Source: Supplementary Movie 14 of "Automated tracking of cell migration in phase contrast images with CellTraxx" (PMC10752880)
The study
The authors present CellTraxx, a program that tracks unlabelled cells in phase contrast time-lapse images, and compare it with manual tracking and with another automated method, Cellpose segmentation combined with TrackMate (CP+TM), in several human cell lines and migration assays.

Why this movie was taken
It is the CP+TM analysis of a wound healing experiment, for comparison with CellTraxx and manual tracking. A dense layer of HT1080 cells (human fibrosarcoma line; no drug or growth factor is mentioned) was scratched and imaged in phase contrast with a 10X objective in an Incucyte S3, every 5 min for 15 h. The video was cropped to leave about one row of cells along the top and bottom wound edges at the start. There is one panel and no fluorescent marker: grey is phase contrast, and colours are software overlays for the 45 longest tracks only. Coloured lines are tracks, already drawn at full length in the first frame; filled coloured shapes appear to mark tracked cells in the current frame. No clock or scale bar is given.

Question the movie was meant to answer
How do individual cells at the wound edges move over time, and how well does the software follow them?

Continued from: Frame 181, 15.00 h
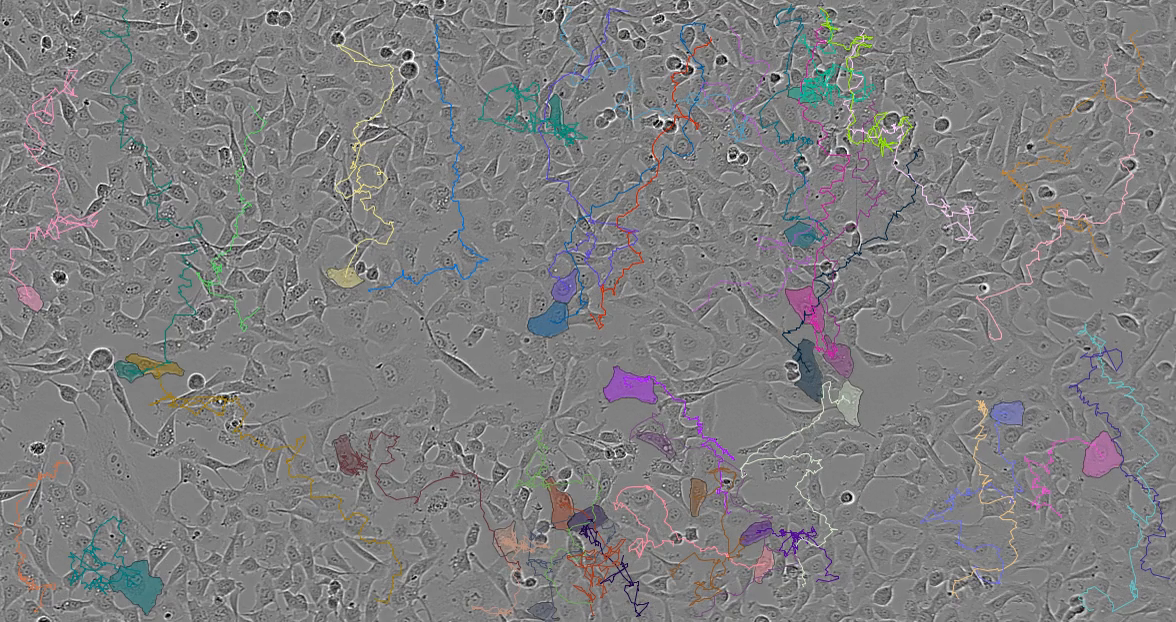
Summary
Scratching gave HT1080 cells free substrate on one side, and they invaded it as weakly coupled individuals. Probably, actin-driven protrusions extended the front, adhesions gripped, and myosin II retracted the rear; no molecules were labelled. Both margins moved inward within the first 20 minutes, without a clear lag. Followers from beyond the crop refilled the loosening bands behind them, so the advance was not just spreading. By 6.83 h nearly two thirds of the gap's width was gone. Closure slowed gradually, from about 10% of the starting width per hour (0 to 4 h) to 7% (4 to 8 h) and 5% (8 to 12 h), and after about 8.5 h the upper margin supplied most of it. Meanwhile cells turned along the margin, replaced protrusions or stretched without net gain. Front cells rounded and divided from at least 3.1 h onward, and several daughters flattened within about half an hour. The fronts met near 10.5 h at two places, one reached by a fan-shaped cell that had crossed alone from the lower margin. Further bridges formed by 12.00 h at the right edge and near 13.5 h, cutting the gap into pockets. At 15.00 h only a few small pockets were left.

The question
The movie answers partly. Individual cells move mostly inward but with very different persistence: upper-middle leaders travel fairly directly (0.00 to 6.83 h), the lower-left leader runs obliquely and then sideways (to 12.17 h), and some lower-margin cells tangle in place. The software follows several spread cells plausibly for hours. It fails repeatedly at division: tracks jump from a dividing cell to a neighbour at 6.42 and 11.75 h, and labels vanish as tracked cells divide near 11.3, 13.1 and 13.8 h. Two touching leaders may have exchanged labels after 14.75 h. The fan-shaped cell, the most persistent invader of the lower margin, is not among the tracks shown. Many tracks start late. Only the longest 45 are shown, without manual tracks, so accuracy cannot be measured here.

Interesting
1. The fronts slow steadily, and the lower one more than the upper. Frequent mitosis, lost polarity or falling pressure from followers could contribute. I am confident of the slowing, unsure of its cause. Test: measure front speed with division blocked, and with different cell densities behind the front.

2. Front cells divide often and re-spread quickly, so mitosis costs ground only briefly. Rounded cells rise in number roughly with the area the cells occupy and show no burst near 11.7 h, so the movie gives no evidence that release from crowding promotes cycling. Test: a FUCCI reporter, comparing mitotic rates at the front, in the band behind and in an unscratched layer.

3. Opposing cells stay close for hours (10.58 to 15.00 h) without clear recoil, suggesting weak contact inhibition between them. This agrees with collision assays in which HT1080 cells did not repel each other but were repelled by epithelial cells, a response that needed EphB2 (PMC6589087). Confidence is moderate, because one tip did retract and the fan-shaped cell stopped on arrival. Test: label membranes and Rac activity, score many head-on collisions, and add an epithelial partner as a positive control.

